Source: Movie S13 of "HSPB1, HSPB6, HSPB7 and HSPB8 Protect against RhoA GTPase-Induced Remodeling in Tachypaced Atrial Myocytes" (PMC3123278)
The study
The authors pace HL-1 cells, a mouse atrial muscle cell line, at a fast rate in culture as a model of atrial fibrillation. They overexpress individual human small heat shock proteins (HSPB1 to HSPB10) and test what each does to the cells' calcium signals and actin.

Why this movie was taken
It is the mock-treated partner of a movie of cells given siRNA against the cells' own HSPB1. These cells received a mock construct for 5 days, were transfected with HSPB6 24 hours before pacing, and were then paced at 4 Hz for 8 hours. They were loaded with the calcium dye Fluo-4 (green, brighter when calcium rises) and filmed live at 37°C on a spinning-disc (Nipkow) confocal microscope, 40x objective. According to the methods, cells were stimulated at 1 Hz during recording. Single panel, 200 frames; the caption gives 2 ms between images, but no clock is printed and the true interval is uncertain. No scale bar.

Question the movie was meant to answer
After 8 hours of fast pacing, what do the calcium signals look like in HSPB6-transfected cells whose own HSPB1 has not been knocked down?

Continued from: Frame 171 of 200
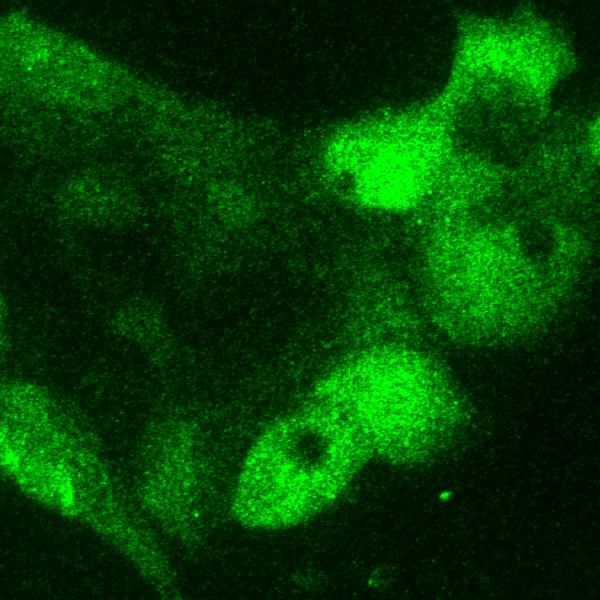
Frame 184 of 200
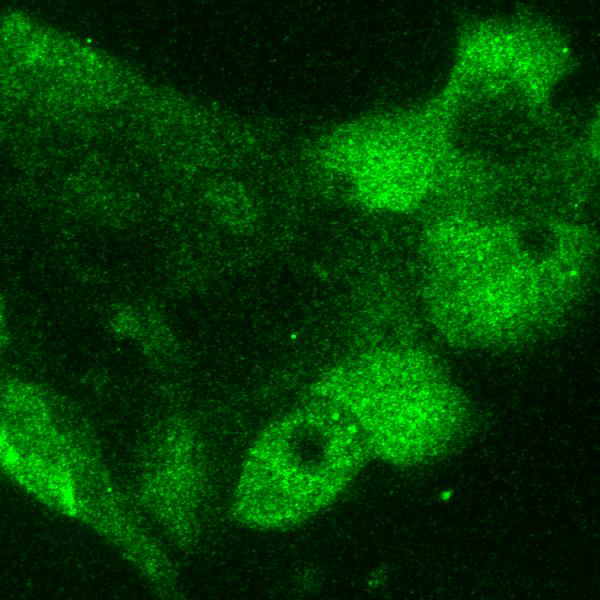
The responding cells finish clearing their sixth load and begin a seventh release on schedule, about 30 frames after the last, so no trigger seen so far has been missed. Flicker aside, Fluo-4 falls in both compact cells and drifts lower in the vacuolated cell to about frame 182. By frame 184 the vacuolated cell has brightened throughout, including the lobe beyond its vacuole, and the small cell in the sheet and the outer cytoplasm of the lower compact cell have risen by a third or more. The left-edge cell does not brighten, so this is calcium rather than flicker. These separated cells again start together, consistent with a shared electrical trigger.

The upper compact cell's margins rise slightly. The cores of both compact cells stay flat while they are unsaturated, leaving each cell more even, which again fits nuclei lagging the cytoplasm.

The oval cell's interior has not begun to rise, and its resting signal is now about 45% above its level before the first beat. The left-edge cell shows no rise and fall beyond flicker, and the slender cell shows no distinct transient.

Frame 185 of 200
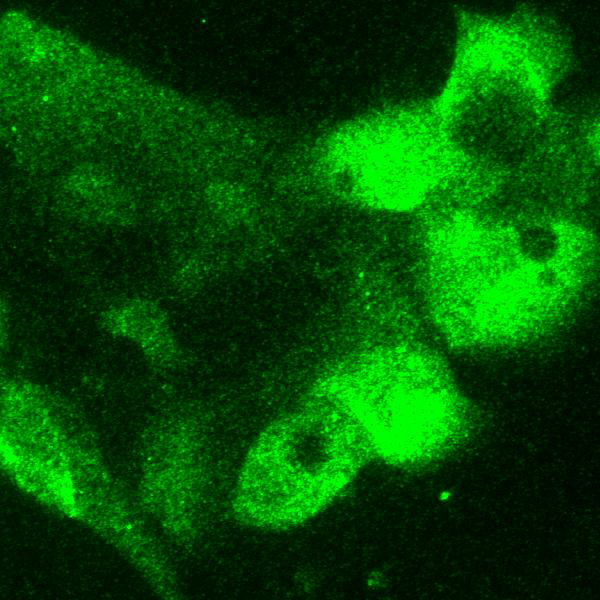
The responding cells are in the steep phase of their seventh release, with ryanodine-receptor release far outrunning SERCA and exchanger removal. In one frame, Fluo-4 jumps throughout the vacuolated cell, both compact cells and the cell at the upper margin, and the small cell in the sheet stands out more clearly. The flat sheet cells are up by about 20 to 45% on their level a few frames earlier. The left-edge and slender cells do not rise beyond flicker, so this is calcium. No front crosses any responder, fitting a shared electrical trigger.

In the lower compact cell, a round patch in the middle rises proportionally less than the surrounding cytoplasm, consistent with a lagging nucleus. The upper cell's core behaves in the same way, although partial saturation now caps its rise; its stillness one frame earlier, before it clipped, keeps a nucleus the more likely reading.

The oval cell brightens by about half at the end near its neighbour and along its outer flank, while its interior has yet to move. Its response beside a strong neighbour is therefore prompt at the contact and late inside, as in earlier beats.

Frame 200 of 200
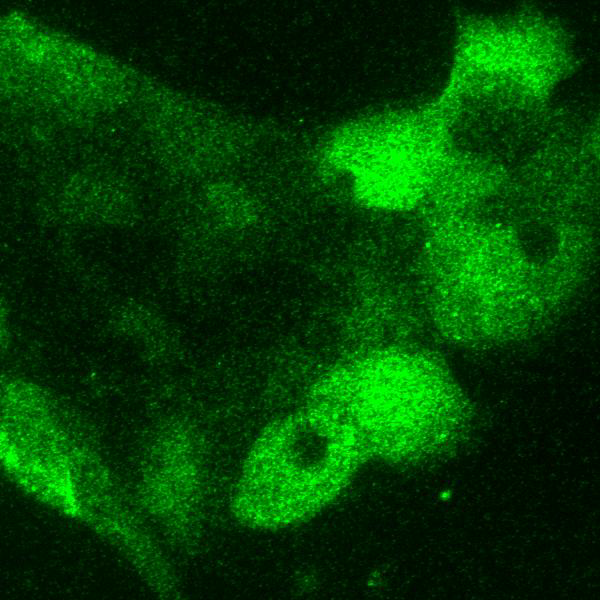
The responding cells complete their seventh release and are clearing it as the movie ends, so none of the seven regular beats was missed in these cells. Fluo-4 peaks around frames 187 to 190. The small cell in the sheet, the lower compact cell's outer cytoplasm and the vacuolated cell lose half their rise by about frames 195 to 199, while the centres of the compact cells stay near saturation to about frame 198 and dim by frame 200; some of that last drop is flicker.

In the lower compact cell, the patch that lagged during the upstroke is now the brightest part, again favouring a slowly exchanging nucleus. The oval cell's interior fills by about frame 191 and now nearly matches its fading neighbour. The slender cell rises by no more than about 10%, and the left-edge cell shows no clear transient.

After 8 hours at 4 Hz, calcium release and removal therefore persist across most of the field with HSPB1 intact, including the dim sheet, with peak size about the same from beat to beat where it is not clipped. Clipping hides amplitude in the brightest cells, and without unpaced or knockdown cells this movie alone cannot credit HSPB6 or HSPB1.

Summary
HL-1 atrial cells raise cytosolic calcium when an action potential opens L-type channels and ryanodine receptors release the sarcoplasmic reticulum store; SERCA and the sodium-calcium exchanger then remove it. Those routes are known from other work; Fluo-4 shows only the resulting rise and fall. Nearly all cells, including the dim flat sheet, fired seven transients together, with upstrokes near frames 5, 35, 65, 95, 125, 155 and 185. At the stated 1 Hz, a frame lasts about 33 ms and the movie about 6.6 s; the caption's 2 ms would imply an implausible 16 Hz. Each rise took a few frames without a visible travelling front, and clearance took most of the cycle. The small cell in the sheet, which never clips, reached 2.4 to 2.8 times rest in every beat, so there was no alternation. It cleared first; the upper compact cell's cytoplasm was slower. The rounded cores of the compact cells filled and cleared late. The oval cell responded promptly near its neighbour but late inside, the slender cell took part only twice, and the left-edge cell showed no convincing transient.

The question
Partly answered. After 8 hours of fast pacing, this HSPB6-transfected culture with HSPB1 intact still produces regular, cell-wide calcium transients, one about every 30 frames, with none missed among seven in most cells. Frames 5, 36, 65, 96, 125, 156 and 185 show the rises; frames 58, 82 and 200 show clearance. Measured the same way in the paper's other movies, the typical peak is about 1.5 to 1.6 times rest here, close to HSPB6 without mock treatment (about 1.5 to 1.6), above tachypacing alone (about 1.3) and below normal pacing (about 2.4 to 2.6). The HSPB1-siRNA partner reaches at least 1.8, so this pair gives no sign that HSPB6 needs HSPB1. Each is one field, Fluo-4 is uncalibrated, the brightest cells clip, and no movie shows which cells express HSPB6, so these are comparisons rather than proof.

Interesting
1. The oval cell's end next to a strong responder rises within about a frame, but its interior lags two to three frames (about 0.1 s) and holds its signal longer. Its resting signal also climbs by about 45% over the movie while its neighbour's does not. Late nuclear filling, weak release deep in the cell or slow removal could explain the lag; rising resting calcium or changing thickness could explain the drift. The pattern is fairly certain, its cause is not. A nuclear stain, a ratiometric dye and caffeine pulses would separate these.

2. The slender cell fires only twice in seven beats: about 8 frames after the second upstroke, and within about 2 frames of the fifth, each time rising 50 to 60% and clearing slowly. Partly blocked excitation or spontaneous release could explain this. I am confident the rises are real, but two events cannot fix the mechanism. Longer recordings with voltage dye, with pacing stopped or ryanodine receptors inhibited, would test it.

3. Rounded cores in both compact cells and in the vacuolated cell lag the cytoplasm at upstrokes (frames 64 to 65, 124 to 125, 184 to 185) and stay relatively bright late (frames 171, 200). These are probably nuclei; in rat ventricular myocytes nuclear transients are delayed and decay more slowly (PMC6373492), which might matter for calcium-dependent transcription. I am fairly sure, although clipping exaggerates the effect in the compact cells; a nuclear stain and a nucleus-targeted calcium sensor would test it.

